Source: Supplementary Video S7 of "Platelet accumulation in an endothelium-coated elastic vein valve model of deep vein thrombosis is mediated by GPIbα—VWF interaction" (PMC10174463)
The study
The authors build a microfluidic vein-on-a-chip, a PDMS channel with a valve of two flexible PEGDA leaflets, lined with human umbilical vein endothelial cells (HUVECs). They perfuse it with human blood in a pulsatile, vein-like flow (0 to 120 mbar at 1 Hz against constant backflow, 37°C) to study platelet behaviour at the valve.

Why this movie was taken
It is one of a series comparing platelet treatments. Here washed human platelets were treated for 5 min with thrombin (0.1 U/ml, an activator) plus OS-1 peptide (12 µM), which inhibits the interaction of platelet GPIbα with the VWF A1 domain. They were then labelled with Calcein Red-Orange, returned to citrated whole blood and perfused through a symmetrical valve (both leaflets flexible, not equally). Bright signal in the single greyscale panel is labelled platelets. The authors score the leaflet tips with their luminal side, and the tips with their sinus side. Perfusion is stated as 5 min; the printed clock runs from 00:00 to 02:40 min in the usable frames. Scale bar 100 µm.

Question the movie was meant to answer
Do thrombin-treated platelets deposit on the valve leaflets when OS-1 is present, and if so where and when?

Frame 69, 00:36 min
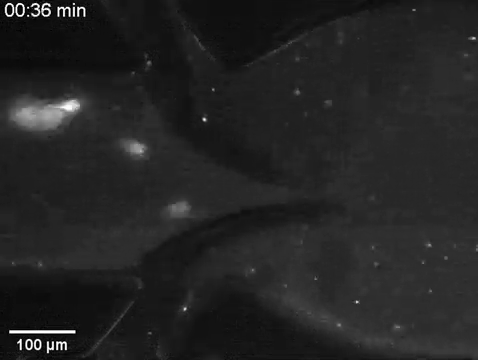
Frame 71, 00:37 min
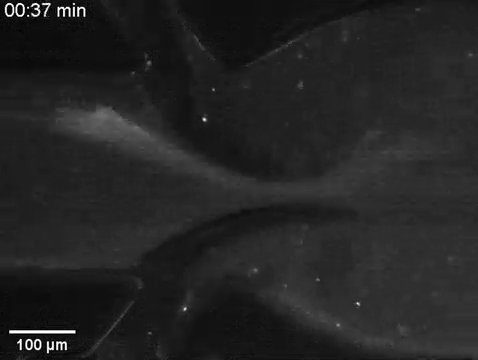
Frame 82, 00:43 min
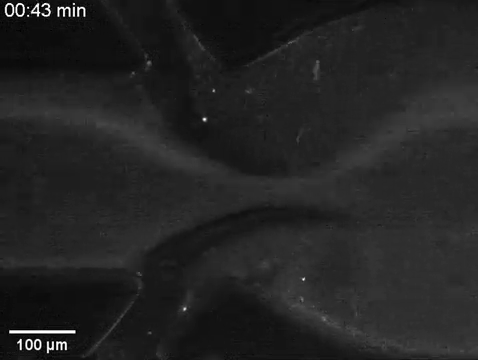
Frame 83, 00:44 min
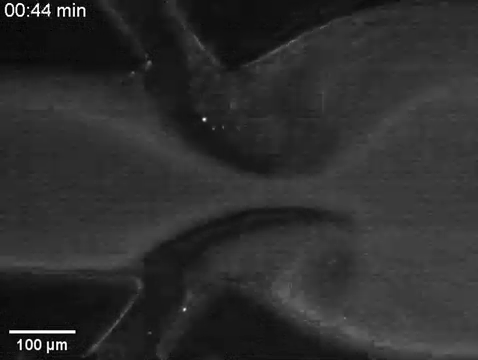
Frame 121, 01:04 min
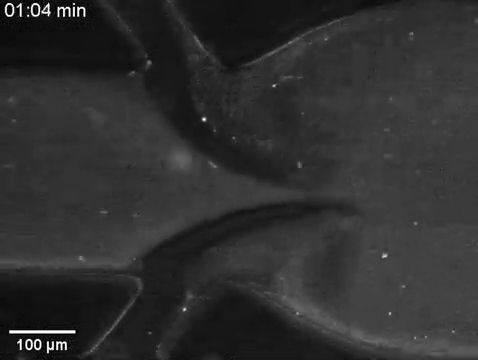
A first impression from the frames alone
Large thrombin-induced aggregates are trapped or parked against the leaflet tips and release every time. Seen: aggregates about 70 µm long sat between the narrowed tips at about 26 s and 75-76 s, close to or touching both leaflets. Others of about 50 µm paused beside the upper leaflet's luminal face near its tip at 59, 120 and 153 s. All were gone by the next opening, with nothing evident left behind. The valve thus acts as a repeated natural contact test: platelet-platelet cohesion survives transit while no lasting grip on the leaflet forms. Inference: integrin αIIbβ3 holds the aggregates together and the GPIbα-VWF A1 step is needed for arrest. Citrate, brief contact, or a gap between aggregate and wall outside the focal plane could also explain the release.

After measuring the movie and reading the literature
Clumps pause when the whole flow slows
Platelet clumps that seem trapped at the valve tips are seen there because the blood nearly stops across the whole view once per pump cycle, so their later departure does not show whether they could stick.

First, what could not be tested: whether any clump touched a leaflet (no depth imaging), and which receptor holds clumps together or keeps them off the wall (no matched early thrombin-only movie, no αIIbβ3 blocker with OS-1).

Thrombin-treated platelets circulate here as clumps, and some sit at the leaflet tips before vanishing. That part is real. A body about 75 x 28 µm fills the gap at frames 49-50, another is there at 141-142, and others lie beside the upper leaflet at 110-111, 223-225 and 284-286. No large residue followed any of 8 events scored.

The meaning given to the pauses is not supported. The movie alternates between fast phases, when almost everything is a streak, and bursts of two or three frames when the whole field is nearly still, about every 10.3 frames. Of 25 bursts scored, 19 held a trackable clump, and in 18 of those 19 one was stalled away from the valve. Near-valve clumps moved a median of 17 µm between slow frames (11 pairs), against 9 µm elsewhere (59 pairs; p = 0.11), the wrong direction for parking. Against this, 4 of the 11 near pairs moved under 5 µm, and the near/far box is crude.

Without OS-1, in the thrombin-only movie, clumps also stall in the slow phase and leave at the next opening, in 2 of 2 bursts viewed (258-263, 284-289). Those clumps were upstream rather than on a leaflet, and that valve was already plugged, so this shows that stall-and-release is ordinary, not that grip is equal. With eptifibatide a moving clump and leaflet masses still appear, which gives αIIbβ3 no support as the glue but does not exclude it.

The clock may mislead. The pulse takes ten frames in 4 of 4 other movies measured, despite different printed intervals, and large jumps fall at multiples of 41 frames. I infer stitched bursts; at the stated 1 Hz a pause lasted about 0.1-0.3 s.

Two points stay open. Brief wedging in up to two events is possible, but gap width did not separate them from clump-free frames. A small spot is fixed near the lower tip from frame 166, so 'nothing left behind' is slightly too strong.

The paper already reports clumping in flow and plots near-zero deposition with OS-1 (Fig 4, Supplementary Fig S1), and the group's earlier chip paper, PMC7497694, describes temporary tip aggregates that detach. What remains is mostly a consequence of pulsatile flow.

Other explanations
1. Contact test (clumps touch, fail to grip because GPIbα-VWF is blocked). FOR: S7 leaflets stay almost bare while S4 and S5 carry large masses, so reduced lasting adhesion under OS-1 is consistent with the paper. AGAINST: no contact is resolved, pauses are field-wide and short. About 10% that these events work as such a test; not excluded.
2. Wedging of a clump between closing leaflets, 2 events (49-50, 141-142). FOR: both fill the gap; 49-50 moves only 4.9 µm. AGAINST: gap width overlaps clump-free frames. About 30% that at least one was wedged; it can coexist with the main explanation.
3. αIIbβ3 holds the clumps together. Untested here. Under eptifibatide (S5) a moving clump appears at 114-119 and masses grow, which gives no support, but the completeness of the block was not shown.
4. Citrate or weak grip. Blood was citrated throughout (Methods), and S4 and S5 still carry masses, so citrate alone does not explain bare leaflets.

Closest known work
PMC10174463 (source, opened): same movie; reports clumping in flow and loss of deposition with OS-1; does not score transits.
PMC7497694 (opened, keyword passages): nearest other paper, same group, valve chip without endothelium. Platelet aggregates form at stiff leaflet tips and detach (e.g. after 93 s); flexible valves 'can potentially detach the platelets that temporarily accumulate at their tips'. Same: temporary clumps at tips released by valve motion. Differs: they form on the tips, no thrombin or OS-1. It images every 100 ms in a particle experiment, which fits the clock inference.
PMC4284388 (not opened, abstract only): review of VWF, GPIb and αIIbβ3.
Left as new: only the possible wedging of one or two ready-made clumps. No paper scoring that was found in 5 searches.

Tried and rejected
Leaflets hold clumps more still than the lumen does: not found (near 17.2 vs far 8.6 µm, p = 0.11), although 4 of 11 near pairs moved under 5 µm. Clumps prop the gap open: not separable. Large residue: none in 8 events; one small spot near the lower tip after a splice, origin unknown. Stall-and-release confined to OS-1: rejected for lumen clumps (S4), untested for clumps touching a leaflet. Cross-movie large-object counts were not used, because moving leaflets and attached masses trip the detector. One batch run gave no output and was rerun.

